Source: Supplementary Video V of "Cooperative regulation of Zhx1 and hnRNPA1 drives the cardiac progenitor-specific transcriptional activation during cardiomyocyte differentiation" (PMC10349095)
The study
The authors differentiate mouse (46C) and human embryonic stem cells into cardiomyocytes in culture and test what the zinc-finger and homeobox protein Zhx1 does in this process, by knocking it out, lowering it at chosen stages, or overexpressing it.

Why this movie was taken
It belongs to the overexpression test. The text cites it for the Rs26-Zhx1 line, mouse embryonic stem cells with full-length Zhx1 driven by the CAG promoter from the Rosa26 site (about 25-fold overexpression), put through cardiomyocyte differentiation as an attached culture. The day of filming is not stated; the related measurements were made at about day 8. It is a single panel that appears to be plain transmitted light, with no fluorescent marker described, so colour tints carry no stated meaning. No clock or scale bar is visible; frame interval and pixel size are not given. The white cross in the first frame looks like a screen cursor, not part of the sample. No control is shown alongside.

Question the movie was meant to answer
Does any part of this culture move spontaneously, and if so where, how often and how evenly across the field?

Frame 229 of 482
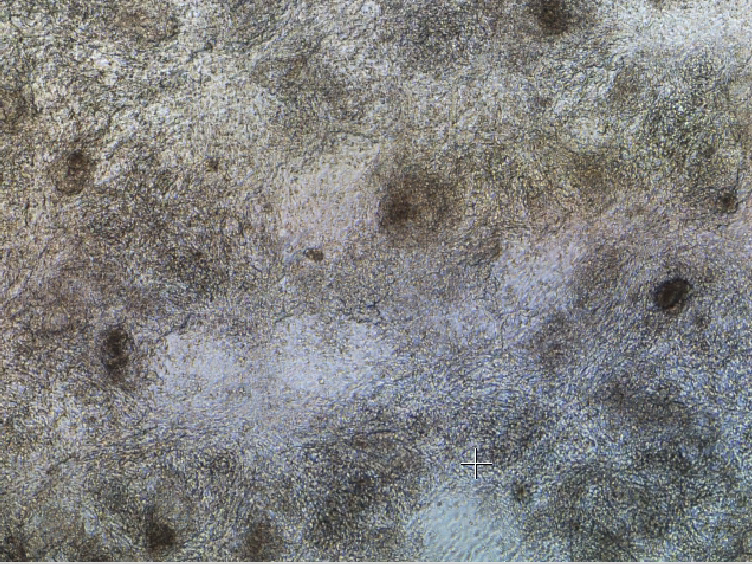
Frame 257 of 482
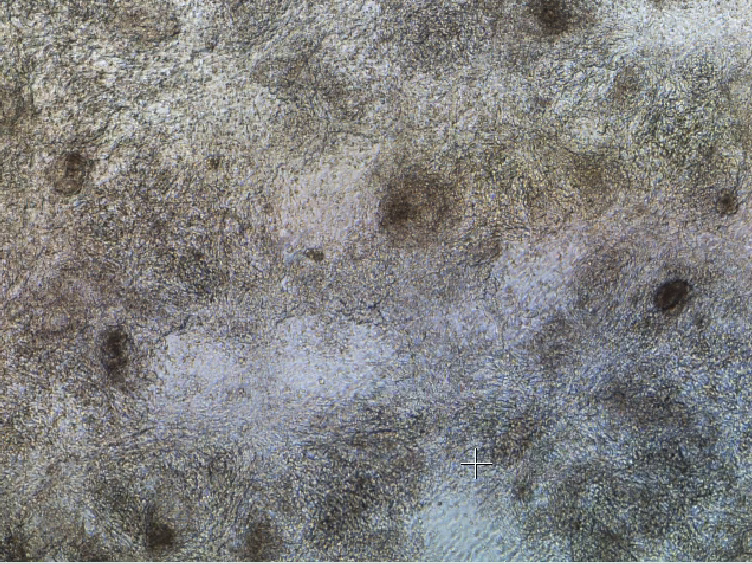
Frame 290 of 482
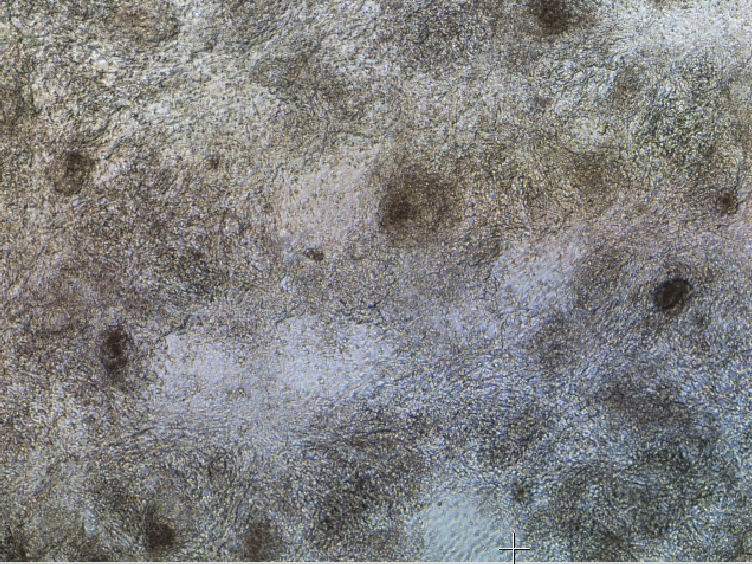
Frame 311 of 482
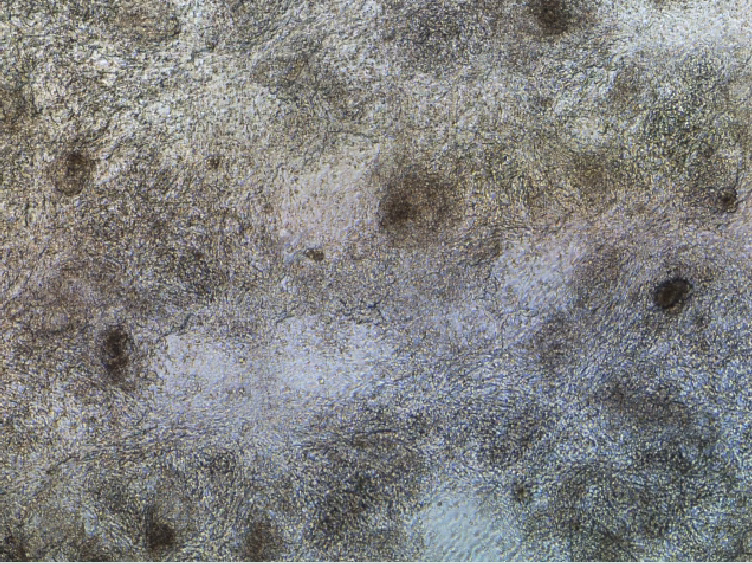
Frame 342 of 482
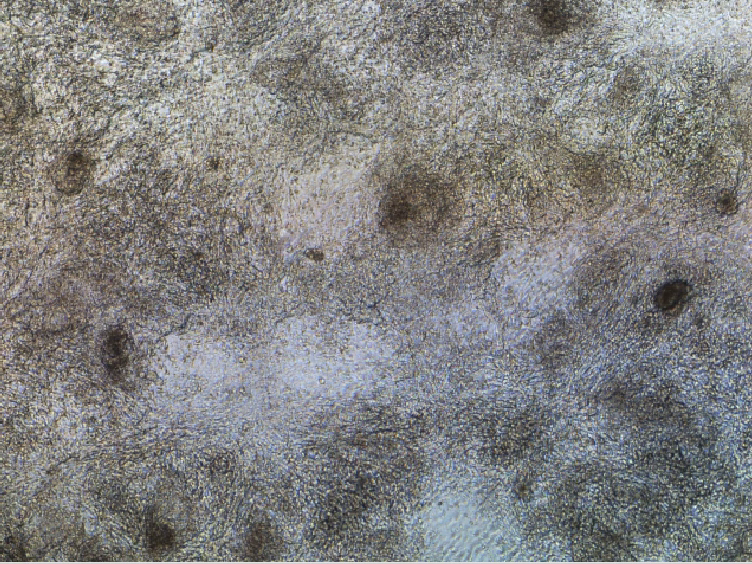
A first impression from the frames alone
Left-to-right lag grows beat by beat, a beat is missed, then the short lag returns, as in Wenckebach-type block. The logged first-movement times of the lower-left group (about 213, 252, 286, 316, 356, 394, 433) and the compact-body group (213, 256, 295, 334, 385, 437) give lags of about 0, 4, 9, 18 and 29 frames. One left beat then has no partner, and the lag is about 4 again. In known heart tissue, a weakly coupled junction driven a little too fast conducts later and later, drops a beat, recovers and starts again. On this reading the unpaired beat would be the one at 394, and 385 would be a very late answer to 356. The rival reading is two separate pacemakers drifting past each other. It is strong, because the lag plus the time since the last compact-body beat only adds up to that group's own interval, and the group starts at its outer margin, away from the left. The series covers a single cycle and the picture renews only about every four frames.

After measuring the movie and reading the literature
Two heart-cell patches drift apart, not conduction block
In one film of beating mouse stem-cell heart tissue, the growing delay and "missed" beat between the left and right patches fit two patches that each keep their own rhythm, one lapping the other once, better than a failing left-to-right connection.

Two limits come first. The decisive tests, pacing or cutting the left side or mapping calcium, cannot be done on a film. And the place where each right-side beat starts is mostly below the camera's resolution.

The first reader's times hold up. From about frame 253 the lower-right patch begins later and later after the lower-left, by roughly 4, 4-9, 13 and 26 frames; one left beat (394) has no partner, and at 433-437 the two meet again. New pictures arrive every 4.28 frames, so each time is good to about two frames. The run covers five of ten right-side beats and happens once.

The block reading is not supported. In the five earlier pairs the lag is around zero, and over the movie the right patch leads in 2-3 of 10 beats, each by a single camera frame. A follower should not lead. The right interval holding the "dropped" beat (47-51 frames) is no longer than the one before it (52), and the lag steps do not steadily shrink. Across nine intervals, lag falls with recovery time at a slope of -0.90 to -0.95. Free-running patches give -0.95 (-1.20 to -0.70), a toy Wenckebach-type follower -0.27 (-0.58 to +0.07). The right patch moves first on its right side in 3 of 10 beats, ties in 7, and never starts on the side facing the left.

Some results point the other way. Resampled slopes range from -1.4 to -0.3, and for the last five beats alone timing error reaches -0.50, so the run by itself does not exclude block. The left patch's own left-edge start is resolved in only 2-3 of 11 beats, and two read the opposite way at low threshold.

The simplest account is two patches with cycles of about 39 and 44 frames, the faster lapping the slower. Free drift gives four consecutive lag rises in 29% of runs. Whether they are coupled is open: the in-step start has a chance probability of about 3-6.5%, tested after seeing the data. A neighbouring upper-right patch does stay one-to-one with the right patch while the leader switches, which hints at coupling there.

In Video I, presumably the control, one corner also drifts, by about 22 frames, while the centre stays locked over 10 of 10 beats; Videos III and IV could not test this. The paper reports no beat timing in the text, figures and supplements opened. Single slips between locked oscillators are published for neurons, and joined cardiomyocyte clusters synchronise to slower rhythms. This is an ordinary case, and says nothing about Zhx1.

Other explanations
(a) LEFT-TO-RIGHT WENCKEBACH BLOCK: about 7%. For: rising lag, one unpaired beat, reset; 7 of 10 LR origins are unresolved. Against: LR leads in 2-3 of 10 beats, whole-movie slope outside the toy follower's range, no pause, reply up to two-thirds of a cycle late, LR left side never first (0 of 10). A route outside the field is not excluded.
(b) RIGHT-TO-LEFT CONDUCTION early, then lost: about 6%. For: LR leads or ties LL in most of the first five pairs. Against: LL starts at its left edge in the 2-3 of 11 beats that can be resolved and in the maps at 255 and 435.
(c) WEAK COUPLING WITH ONE SLIP: a version of the best explanation, about 40-45% of the total. For: early near-zero lag, LL about 44 frames per beat then and about 37 later. Against: early closeness arises by chance in 3-6.5% of free-running runs, chosen after seeing the data; one slip only.
(d) IMAGING ARTEFACT as the cause of the lag: about 2%. Screen-capture renewal limits timing, but lags of 13 and 26 frames are three to six renewals and both patches are in the same pictures.
(e) PASSIVE PULL in the border strip (x 290-380, y 430-540): seen as mixed double peaks, so the strip is not evidence of conduction.

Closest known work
NEAREST: PMC4022488 (opened, passages): coupled neuron pairs switch between 1:1 locking and slipping, including a locked record with a single slip in which the faster cell laps the slower, attributed to slow drift in period. Same timing form; neurons, not heart cells.
PMC8178324 (opened, passages): two cardiomyocyte clusters of different rate synchronise on contact to a slower rhythm and speed up on separation. Closest in tissue; no slip series in the passages read.
PMC12900431 (opened, passages): phase resetting, N:M entrainment and parasystole in hiPSC-cardiomyocyte spheroids; externally paced.
PMC4710702 (opened, passages): regional calcium synchronisation in iPSC-cardiomyocyte clusters; no beat-by-beat lag.
PMC3973360: listing only. Wenckebach case reports: listing only.
Left as new: only one unperturbed example of such a lap between neighbouring regions of a mouse ES-cell-derived sheet.

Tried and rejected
My first draft counted LR starting on its right side in 10 of 10 beats, from sub-frame interpolation. Recounting in real camera frames gives 3 of 10 with 7 ties, so that claim is withdrawn. Raw difference thresholding could not find picture renewals. Nearest-beat pairing turns the +26 lag into -8. Border-strip onsets mix both sides. Neighbour pairs tested in passing: the upper-left patch ties or follows LL by 0-13 frames over 11 pairs; the upper-middle-right patch stays one-to-one with LR but its lag switches from -4/-9 to +4/+9, which suggests coupling there and does not fit wholly separate patches everywhere. A first attempt on Videos III-IV gave no output and was rerun. Literature searches found no Wenckebach report in such sheets.

